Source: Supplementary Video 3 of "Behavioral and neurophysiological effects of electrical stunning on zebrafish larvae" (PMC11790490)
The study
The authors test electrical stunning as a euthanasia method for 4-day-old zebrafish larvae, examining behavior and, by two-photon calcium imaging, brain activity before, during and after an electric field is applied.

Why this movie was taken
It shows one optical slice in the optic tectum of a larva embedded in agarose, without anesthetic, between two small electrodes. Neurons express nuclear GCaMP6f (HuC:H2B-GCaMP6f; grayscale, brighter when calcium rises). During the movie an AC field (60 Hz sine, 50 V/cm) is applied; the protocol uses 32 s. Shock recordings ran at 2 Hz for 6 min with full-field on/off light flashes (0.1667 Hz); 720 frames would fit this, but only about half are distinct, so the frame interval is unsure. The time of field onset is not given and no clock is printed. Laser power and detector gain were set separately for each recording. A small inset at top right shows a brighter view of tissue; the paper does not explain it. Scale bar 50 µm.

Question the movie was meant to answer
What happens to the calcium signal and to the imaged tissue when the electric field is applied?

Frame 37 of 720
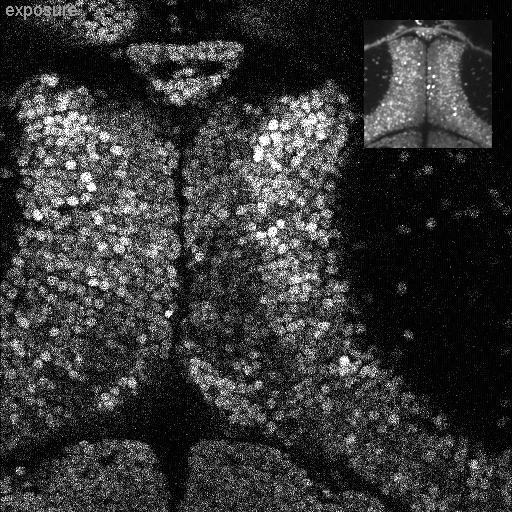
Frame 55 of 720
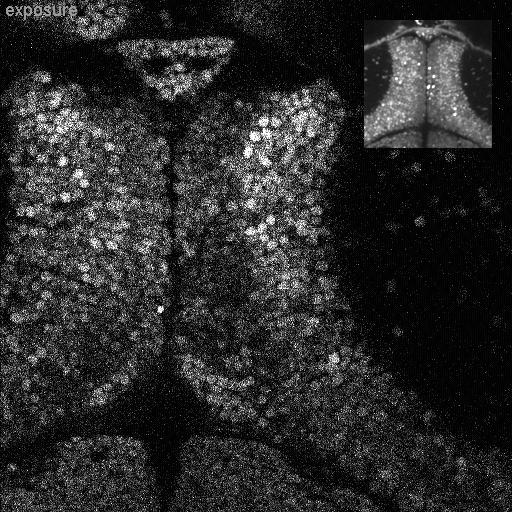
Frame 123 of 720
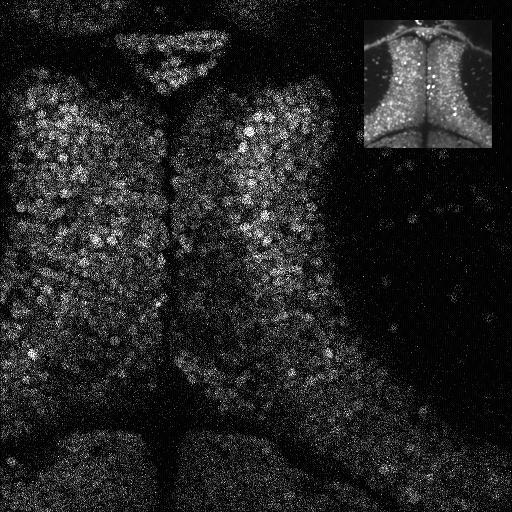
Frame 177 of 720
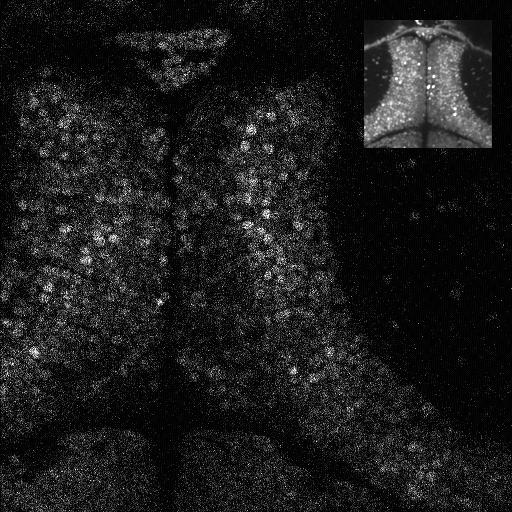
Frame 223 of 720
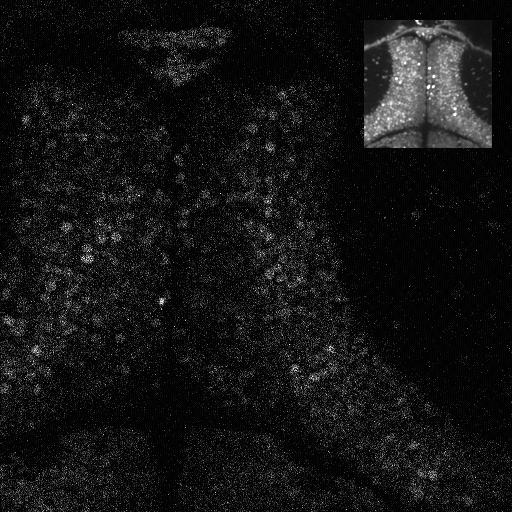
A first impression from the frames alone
The calcium decline stops when the field stops, holds a plateau, then speeds up. Seen: signal falls under the field, flattens around the loss of the exposure label (after about frame 73), stays near level to about frame 110, then falls ever faster to about frame 230. Known: nuclear GCaMP6f usually clears within seconds, and bleaching would not pause and then accelerate. Inference: the field may limit calcium entry (depolarization block, channel inactivation), after which a prolonged discharge or stalled extrusion holds calcium up until a delayed collapse. Alternatives: Joule heating dims GFP-type indicators, so cooling after the field could mask continuing calcium loss; movement and plane change also stop with the field.

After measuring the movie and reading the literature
Brain calcium signal stops fading when shock ends
In one fish larva given a lethal electric shock, the bright calcium signal in the nerve cells of one imaged brain slice faded while the field was on, stopped fading within about a second of its end, stayed nearly level on average for roughly 15 seconds, and then faded away; why is untested.

A larva is killed with a 32 s alternating field while nuclear calcium is imaged in one tectal slice. The first reader saw the signal fall under the field, pause at its end, then drop faster. What cannot be tested comes first: with one field duration, no reference dye and no temperature, pH or voltage record, neither the cause nor a strict dependence on field-off can be established.

The observation itself survives. The exposure label disappears between frames 73 and 75. Of 553 tracked nuclei, 500 lost more than 5% between frames 53 and 75 (median 19%); over the next 22 frames the median loss was 1%, and the fall slowed in 485. It is a population plateau: 199 cells still lost more than 5% and 177 gained more than 5%, much of this being noise. A two-line fit breaks at frame 74 (73-75), and no separate time gives a comparable change. The later fall starts rostrally and reaches caudal tectum tens of seconds later.

Bleaching is excluded, since bright cells keep 99% of their signal under the same scan after the break. Movement is the most awkward rival, because it ends at the same moment, larger jumps carry somewhat larger losses, and one cluster loses 8% in a single step. But the fall persists among frames in nearly the same position and after regression on position, and nuclei keep their size and contrast. A depth change cannot be excluded. Heating is limited by the reported lack of temperature rise and by the absence of rebound, but may contribute; acidification is untested.

The likeliest reading, at about 45%, is a change in the balance of calcium entry and removal when the field ends. An earlier argument of mine, that regions with different histories share one break, failed when the anterior cluster was tracked, so confidence is lower. The speeding up needs no delayed collapse: one logistic, as a saturating indicator would give, describes it.

The source paper plots this shape without discussing it. Fig. 4b shows a shoulder in most of seven fish, though one breaks near 20 s and two have steps. Its exposure bar covers about 14-16 s on its own axis, which separates the breaks from field-off. The nearest outside paper opened, on calcium waves after cardiac arrest in zebrafish, reports no such break. New here are the dated break and the regional timing, in one larva.

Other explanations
1. Field-dependent dimming that is not calcium (heat, pH), about 25%. For: would start and stop with the field. Against: paper states no temperature rise in the imaging setup; 0.85 W/cm3 for 32 s gives at most about 6.5 C with no heat loss (my arithmetic), probably about 10% dimming (general knowledge), less than the 32% lost from 41 to 75; no rebound on cooling (ratio 0.99). A partial role, including cooling hiding a continued fall, is not excluded. Acidification untested.
2. Movement, plane change or stretch, about 18%. For: jumps end together with the fall; more brightness is lost per large jump (2.9% per step, 9 steps) than per small one (1.6%, 8 steps); the anterior cluster drops 8% in one step, 71 to 73; 3% sideways stretch relaxes by 79; two Fig. 4b traces have abrupt steps. Against: brightness falls among near-identical positions too (frames 55, 59, 65, 69, 71: 87.1, 84.5, 81.0, 77.1, 75.0) and also across small jumps; nucleus width and contrast unchanged. Depth was not imaged.
3. Intrinsic two-phase decay coinciding with field-off, about 10%. For: one duration; one fish breaks near 20 s. Against: sharpness of the break.
4. Bleaching, under 2%: the 276 brighter cells (ranked on separate frames) keep 0.99 of their signal after the break under the same scan; the 276 dimmer cells before it kept 0.80.
5. Electrical pickup or display change, under 2%: background 4.82 at label onset, no step at offset.

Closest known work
PMC11790490 (opened; source), nearest: same experiment, and Fig. 4b already plots the shoulder. What is left as new: stating the break, dating it to field-off in tracked cells, and the graded regional timing of the later fall.
PMC5583756 (opened, passages): nearest outside paper. Zebrafish HuC:GCaMP5 calcium wave and overload after cardiac arrest. Same: neuronal calcium load across the brain of a dying larva. Differs: no field, wave about 1800 s after arrest, no offset-locked break.
PMC13461163 (opened, passages): neuronal NCX1 and calcium rises in spreading depolarization after mouse stroke. Differs: no field.
PMC3528752 (opened, passages): calcium influx after nanosecond pulses in hepatoma cells, measured 10 min later. Differs: no time course across offset.
PMC9313431 (opening only): delayed calcium deregulation after glutamate. PMC13607438 (opening only): spreading depolarization after seizures. PMC6726217 (opening only): fish stunning, no calcium imaging.
Ten searches found no report of nuclear calcium breaking at the end of a stunning field.

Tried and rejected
Row-by-row search for 60 Hz wobble as a field marker: noise-dominated, uninformative. Nuclear swelling: width unchanged, area change about 3%. Sideways position as cause of the fall: slope unchanged by regression. Different regional histories as proof of a field lock: withdrawn after tracking the anterior cluster. First bleaching test ranked cells partly on the tested frames; redone on separate frames with the same result. Selection on frames 79-91 raises those frames by about 2%; excluded from break fit and the 53/75/97 comparisons, though not from the tracked placebo scan of a check. A wave sweeping the plateau: not seen; the late fall is graded, earlier rostrally and around the posterior midline. Every second file frame was decoded, so duplicates were not tested and timing is good to about 1 s.

